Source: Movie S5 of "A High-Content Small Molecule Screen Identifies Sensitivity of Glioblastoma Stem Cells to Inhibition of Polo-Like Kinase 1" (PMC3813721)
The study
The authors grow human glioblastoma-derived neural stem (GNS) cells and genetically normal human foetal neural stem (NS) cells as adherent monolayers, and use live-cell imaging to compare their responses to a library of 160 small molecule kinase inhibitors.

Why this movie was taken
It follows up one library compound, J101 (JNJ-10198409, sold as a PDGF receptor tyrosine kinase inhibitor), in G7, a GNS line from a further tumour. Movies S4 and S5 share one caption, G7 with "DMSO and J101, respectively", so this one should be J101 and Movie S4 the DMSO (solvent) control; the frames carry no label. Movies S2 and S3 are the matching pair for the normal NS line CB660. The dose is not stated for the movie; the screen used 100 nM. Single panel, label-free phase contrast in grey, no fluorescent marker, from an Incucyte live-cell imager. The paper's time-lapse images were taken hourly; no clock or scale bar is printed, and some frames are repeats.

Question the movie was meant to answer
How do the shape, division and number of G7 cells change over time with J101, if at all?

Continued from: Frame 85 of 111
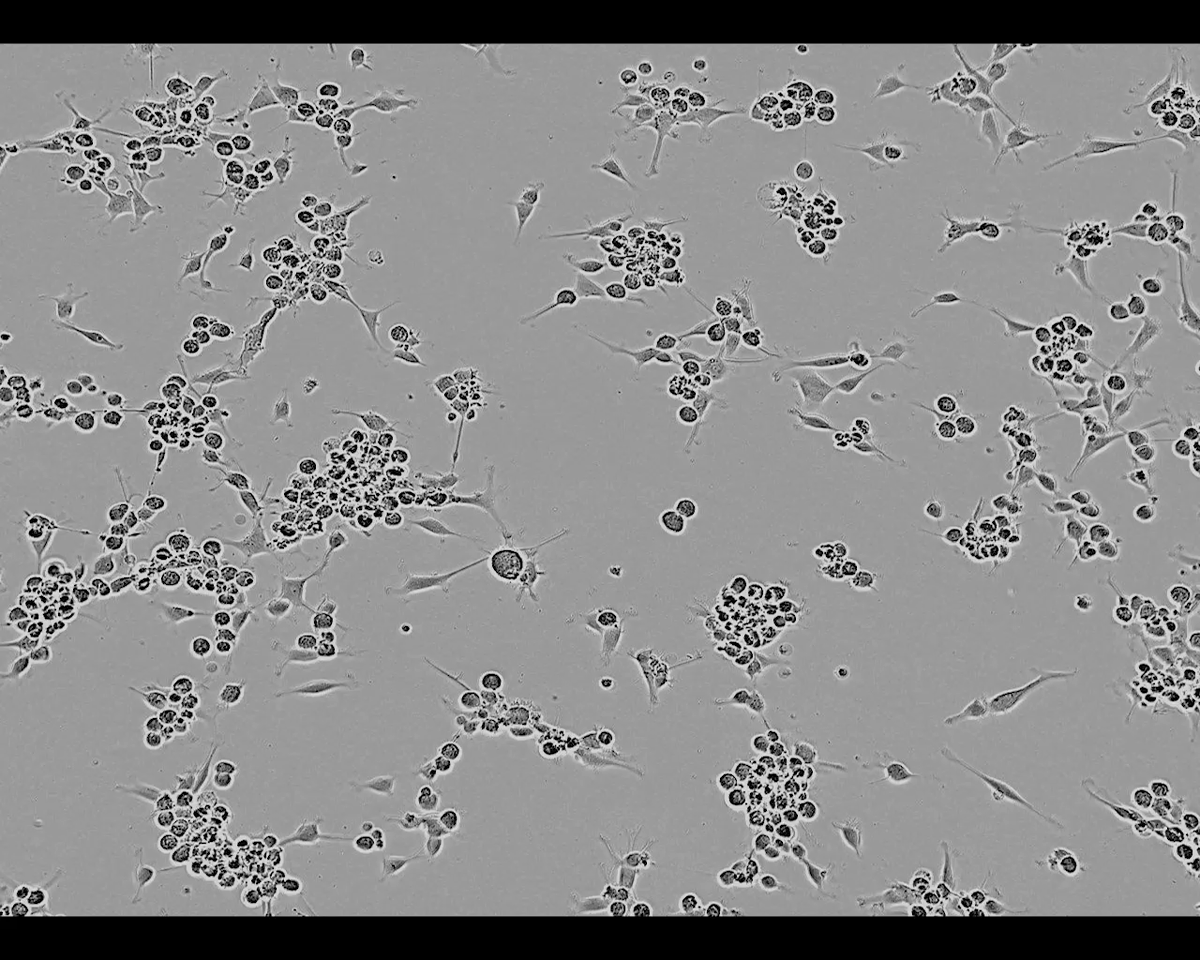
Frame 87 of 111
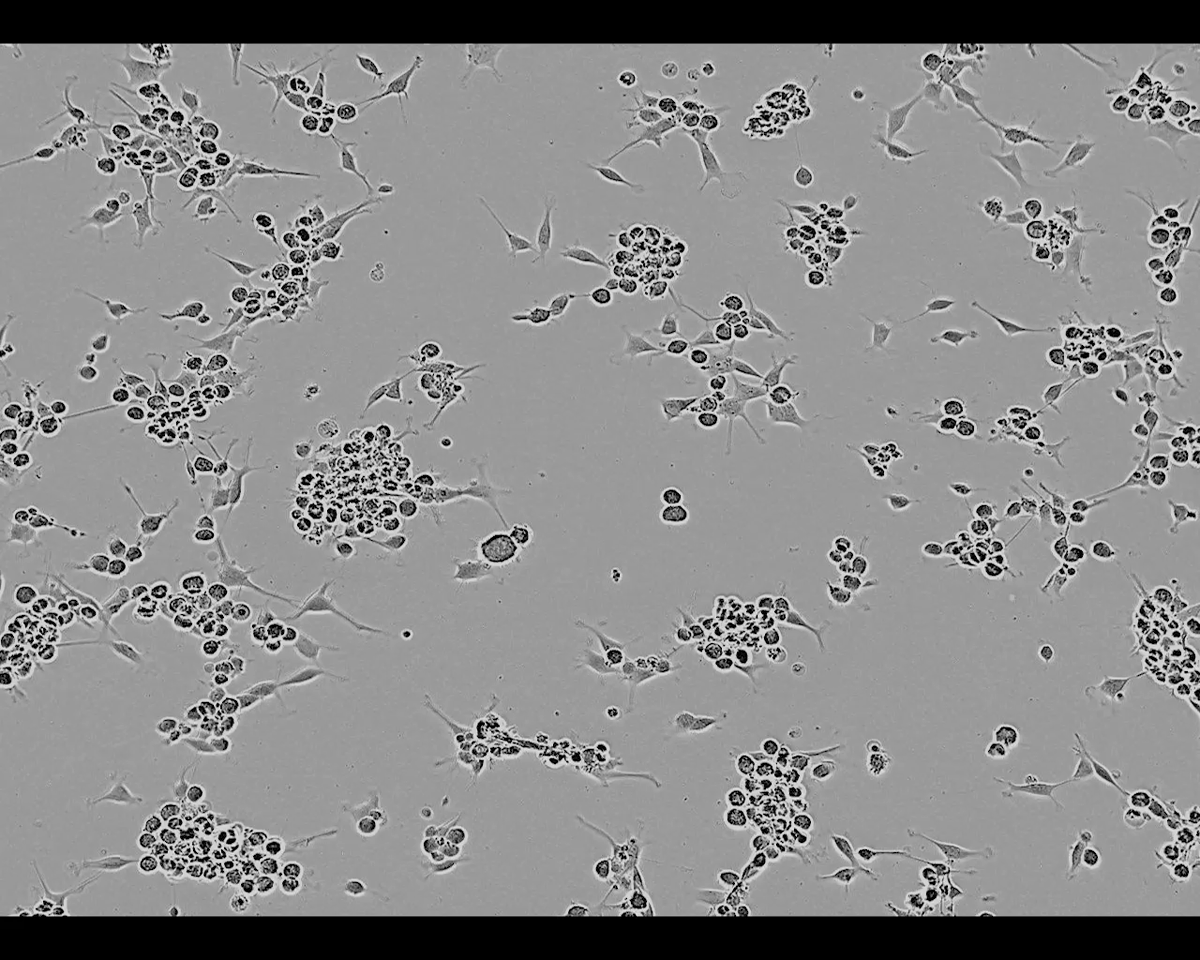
The re-spreading I noted does not hold: round G7 cells can flatten briefly and then round again. Right of the large lower cluster, the two spread cells lying end to end at frame 85 have apparently become two touching round cells by frame 87. The compact cell that had put out processes is now probably a rounded, granular body with a small bleb. Attachment and detachment therefore alternate in some cells, so shape alone cannot prove mitotic exit.

Elsewhere, the spread minority keeps redistributing spheres. The large left mass draws in its lower-left lobe to become a compact, rounded aggregate, while the flat cells that bordered that lobe lie apart from it. To its left, two groups are bridged by a long, straight process, so flat cells still support long extensions, probably under tension.

The isolated central pair swings by roughly a quarter turn and one cell becomes oval, without a spread neighbour touching it. Weakly anchored spheres can evidently pivot unaided, although the pair does not travel, divide or re-spread.

The large granular cell has neither divided nor flattened; it is slightly oval, which leaves mitotic entry and temporary contraction equally open. A pale, granular balloon lies on the left mass as the upper-right one disappears, consistent with sporadic death.

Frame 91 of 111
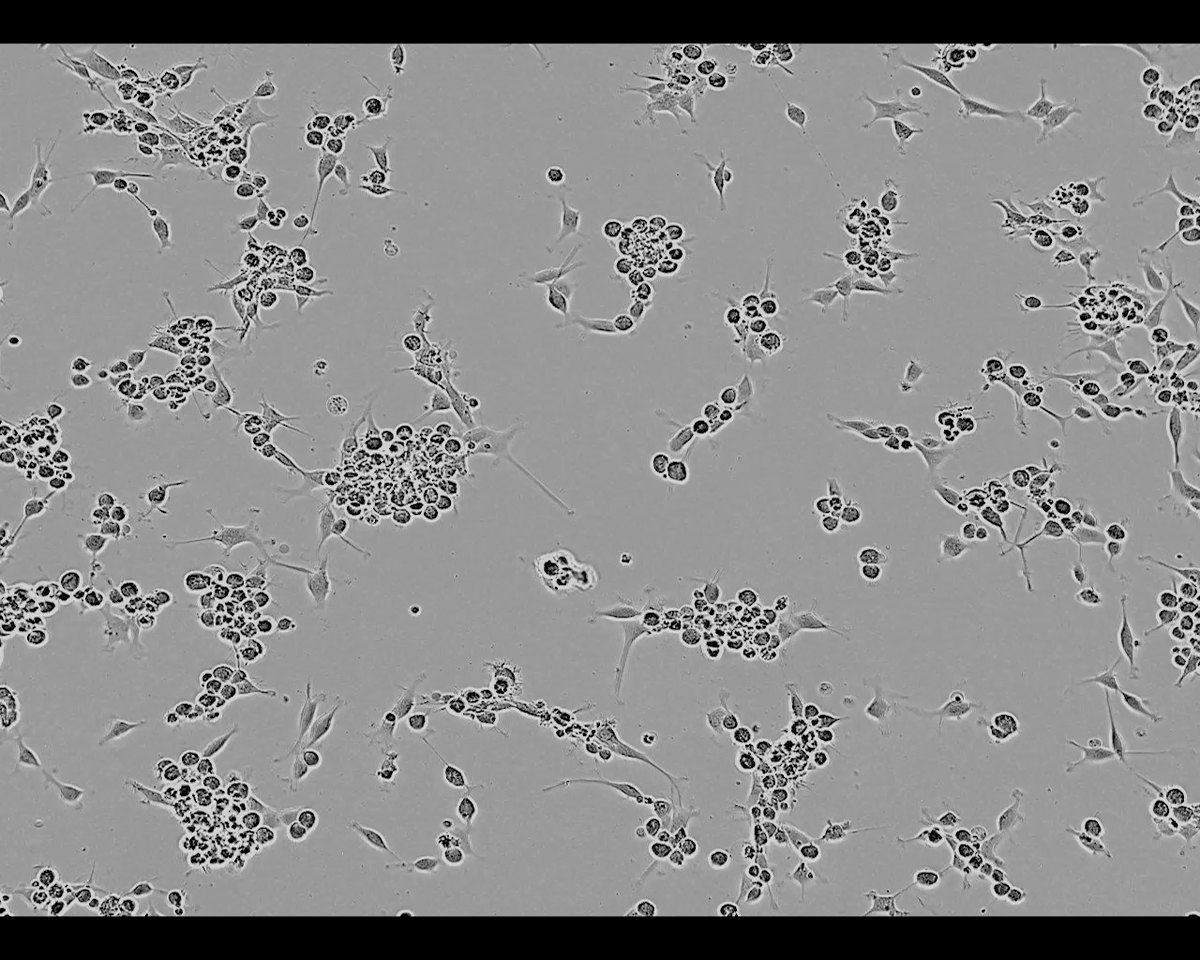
The large granular G7 cell apparently breaks up into several bodies at once. It is still a smooth, dark oval at frame 89, touching a flat cell, but by frame 91 a pale, lobed envelope holding several dark bodies lies nearby. A rounded cell that has stayed smooth for three images and then becomes multilobed may be attempting a multipolar division, as an enlarged, probably polyploid cell with too many spindle poles could. Violent blebbing or fragmentation in death is the alternative, and this single image cannot separate them. No pair of re-spread daughters is evident.

The isolated central pair only rotates through frame 89. By frame 91 a chain of spheres and elongated cells from the group above reaches it, and the pair has shifted toward that chain by about one sphere's width. Movement on contact supports traction by spread cells and adhesion between spheres. The pair's larger cell is still round and undivided after at least seven imaging steps, far longer than a normal mitosis.

On the left, flat cells keep regrouping the round ones: the lower groups join into an arc, then part again, while the large mass stays compact. The balloon once beside that mass persists, now clearly detached. Most other spheres remain intact, with no wave of recovery.

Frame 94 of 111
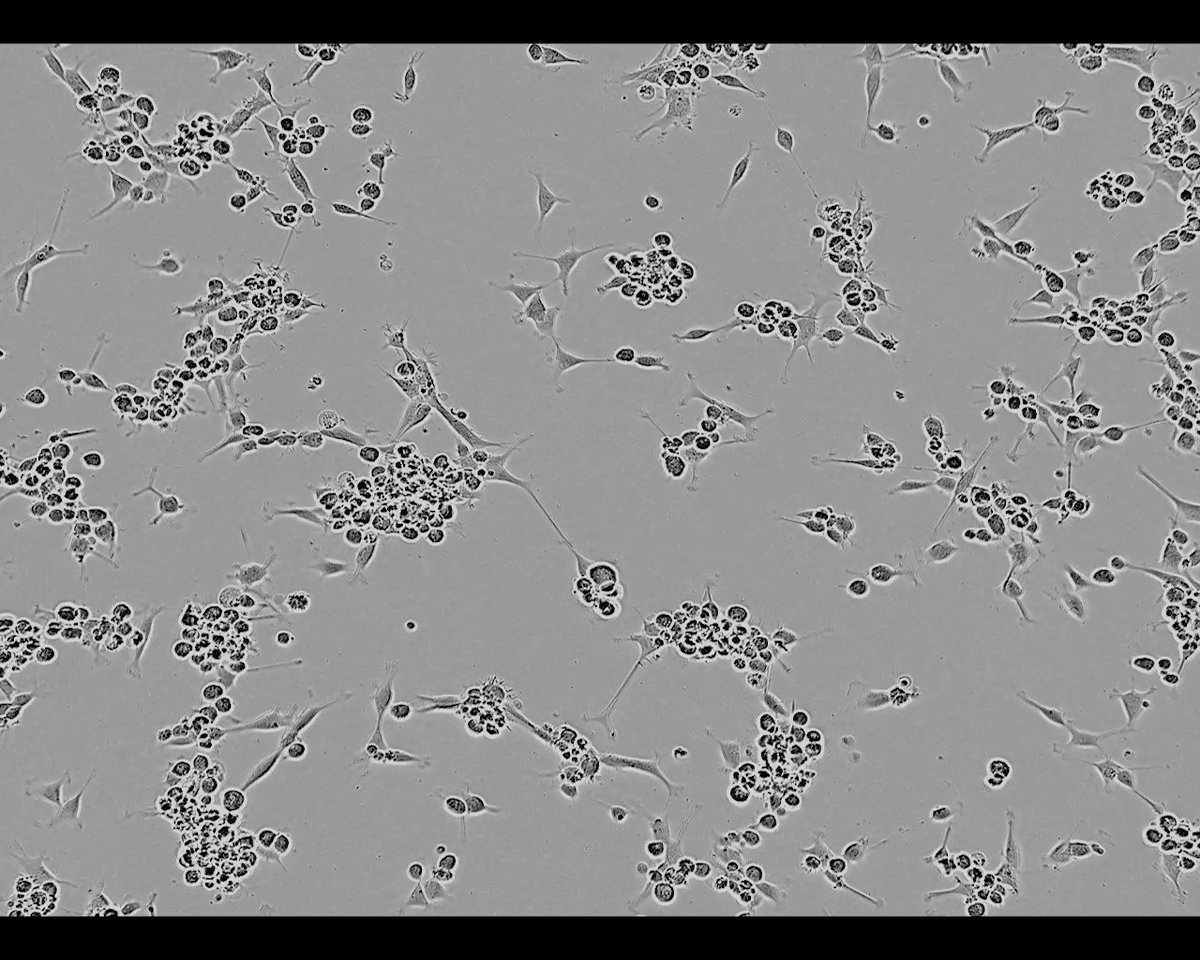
The large granular G7 cell has most likely split into several unequal, intact bodies rather than died. Where the lobed envelope lay at frame 91, there is now a tight cluster of smooth, dark bodies: one most of the parent's width and several smaller ones. Apoptotic fragments would be expected to turn granular, so a multipolar division of an enlarged, probably polyploid cell fits better. Polyploid cancer cells divide in this way in other live-imaging work (PMC6721694). The smallest bodies may still be fragments, and a small round cell attached before the split is probably among them. If this is right, J101 does not hold every rounded cell before cleavage. The long process of a flat cell on the large left mass now reaches this cluster, so it could be pulled next.

Spread cells keep regrouping the others. The chain that had reached the once-isolated central pair contracts onto it, with flat cells reaching outward, and the two lowest left-hand groups join into a column. The detached balloon near the large mass now touches a chain of cells there.

A pale, granular balloon on a lower-left group and a clumped, granular sphere beside it suggest further deaths. Most round cells persist, without a wave of re-spread daughters.

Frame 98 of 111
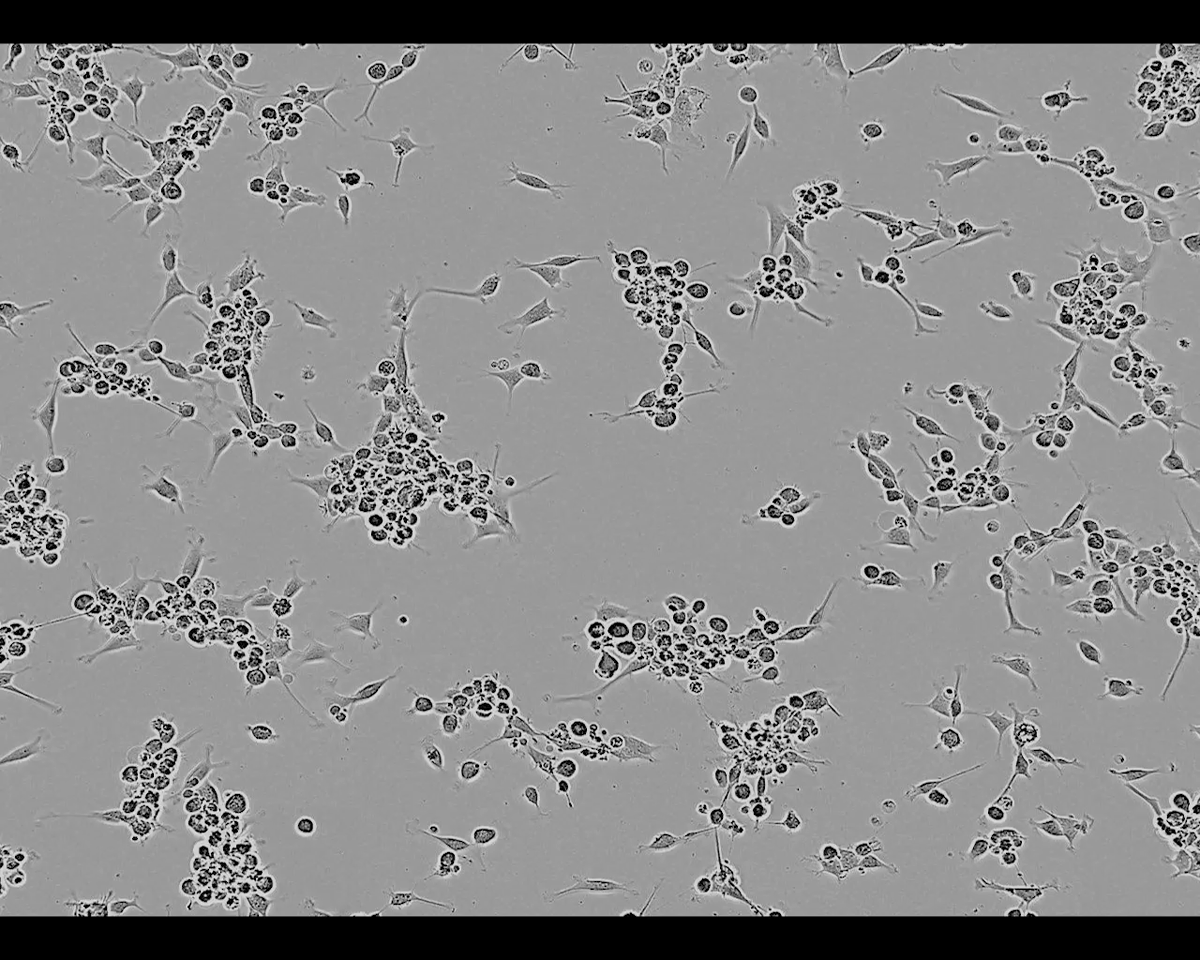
The bodies from the large G7 cell's split survive and are captured by a neighbouring clump, while flat cells go on rearranging round ones that remain largely stalled. By frame 96 the long process from the large left mass has let go of this cluster, which flat cells now join to the lower central group. Its smooth, dark bodies, roughly half to two-thirds of the parent's width, are still intact at frame 96. At frame 98 several similar bodies sit at the left end of that group, flattened against one another. Their persistence over several images favours a multipolar division over apoptotic fragmentation, although they have not re-spread. Which group wins a sphere probably depends on whose adhesions hold.

On the right, spheres and flat cells form an open ring at frame 96 that breaks up by frame 98. At lower left, a compact group opens into an elongated band edged by flat cells, while the column below it detaches. The rosette above the former central pair is joined to it by a chain.

The balloon on the lower-left group persists, as does the clumped, granular sphere beside it, so these cells die slowly. Recognisable spheres fall from about 240 to 200 and separate flat cells are scattered in the gaps, so some round cells may be re-spreading, though crowding hides others.

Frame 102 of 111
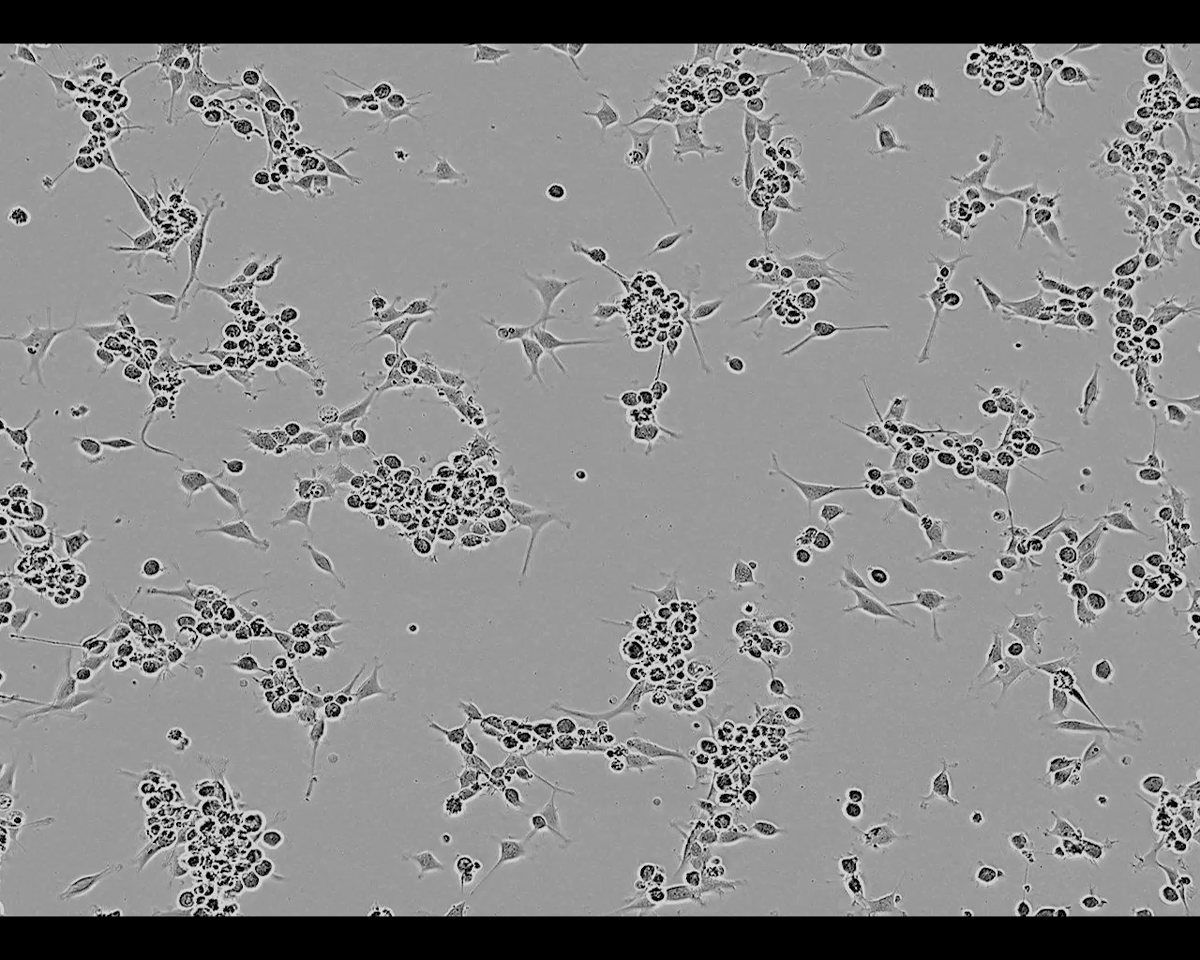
The G7 cells remain largely stalled as spheres, and the interval shows flat cells opening one clump while others close. Above the large left mass, the stalk divides into two arms by frame 100. By frame 102 a strand of spread cells and spheres arches over bare substrate, while the mass below stays packed, so sphere contacts there outlast those with the peeling strand. The rosette in the centre draws in its chain, leaving only a thin process, probably under tension, to the small group below. The lower-left column and its neighbour merge, and the lower central group compacts after shedding a few cells, again without growth.

Two pairs of touching, spread cells lie left of the large mass by frame 102. They could be rare daughters, but neighbours meeting is equally likely, as no parent division is seen. Balloons persist in the lower-left band and one is clear on an upper clump, consistent with slow, sporadic death.

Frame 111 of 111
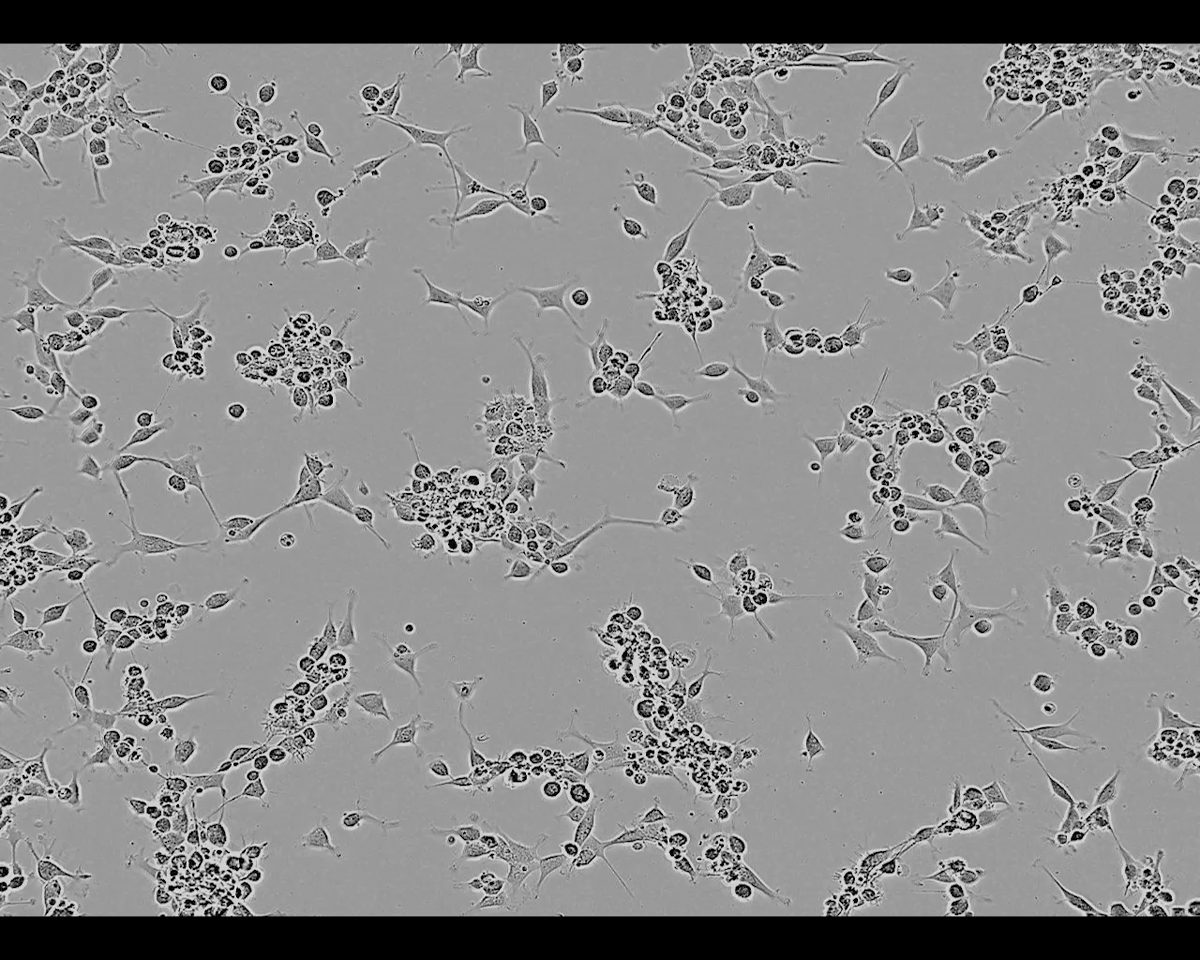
G7 cells end the movie with many still round, but a partial return of spread cells is now evident. Process length across the field rises by about a fifth from frame 102 to frame 111, while the count of spheres stays near 200. Left of the large mass, spread cells lengthen and meet tip to tip, forming an open network by frame 111. Some were probably released from dispersing clumps, but others may have left the round state by slippage or loss of drug effect; none traces to a division.

A second oversized cell, near the lower right, is a large smooth sphere at frame 106 and a tight group of two or three lobes by frame 109, perhaps another abnormal cleavage. Traction keeps reshaping the groups: the lower-left band breaks up by frame 107, and its right-hand column stretches to join the group below by frame 109. The band's balloon is gone by frame 105, while a small granular body lies free in the network at frame 111.

Overall, persistent rounding, absent from the DMSO culture, favours impaired mitosis over PDGF receptor blockade alone. In other glioblastoma lines the same compound raises the mitotic marker phospho-histone H3 (PMC6162497), and that paper cites evidence for lost PLK1 phosphorylation in glioblastoma stem cells. Proof here needs DNA and spindle labels.

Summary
G7 glioblastoma-derived cells grow as a spread, process-bearing monolayer. To divide, they normally loosen adhesions, round up, split and re-spread within an hour or two. Through frame 11 most cells are flat. At frame 12 they retract together and lose about 40% of their process length. The network stays reduced, while DMSO cells, whose field jumps at the same step, keep theirs. Smooth round cells then build up from about 30 at frame 10 to 130 at frame 31 and 205 at frame 42, hold near 230–250 from frame 49 to 91, and number about 200–220 at the end. This gradual rise fits unsynchronised cells entering mitosis one by one and stalling. Flat cells probably drag the weakly anchored spheres into clumps that fuse (frames 61, 70, 79) and split (frames 66, 98, 107). Death is slow, and most spheres stay intact. Late in the movie spread cells partly return. The 111 frames hold 52 distinct images, about 51 hours if hourly.

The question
The movie, set beside its DMSO control, answers most of it. Shape changes twice: an immediate, lasting loss of long processes, then rounding. DMSO cells keep their processes and hold only about 50–80 round cells late on. Productive division is impaired: one flat cell rounds between frames 74 and 76 and is still round and undivided at frame 91, at least seven imaging steps later. Exact cell number cannot be counted in clumps, but cell-covered area falls from 63% (frame 8) to 30% (frame 59) and recovers to 42%, while DMSO rises from 62% to 70%. Covered area also falls because cells round up, so it does not measure loss. The normal NS line also gains round cells with J101, but fewer (about 55 by frame 46), falling to about 30 later. Impaired mitosis explains this better than PDGF receptor blockade alone. In other glioblastoma lines the compound causes G2/M arrest with raised phospho-histone H3, and that paper cites evidence for PLK1 (PMC6162497). The movie itself cannot identify the target, and each condition is one field.

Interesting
1. Process loss precedes rounding and affects interphase cells within one image (frames 10–12), so J101 probably has a second action apart from mitosis. Confidence is high for the effect, low for its cause. A selective PLK1 inhibitor and a different PDGF receptor inhibitor, compared with tubulin and actin labels, would separate the two.

2. An oversized, probably polyploid cell rounds by frame 85 and becomes several unequal, smooth bodies by frames 91–96, suggesting a multipolar division despite J101; a second may do so by frame 109. Some round cells also re-spread and round again (frames 83–87). Confidence is moderate. H2B-GFP, a centrosome marker and drug washout would show whether arrest leaks, slips or ends in abnormal cleavage.

3. Death is slow and uneven: a pale balloon swells and shrinks repeatedly on what is probably one cell (frames 44–81), so counting balloons would overstate deaths. Confidence is moderate for slow death, low for mechanism. Live caspase-3/7 and membrane-integrity dyes, with a caspase inhibitor, would show the sequence and whether arrested cells are those that die.

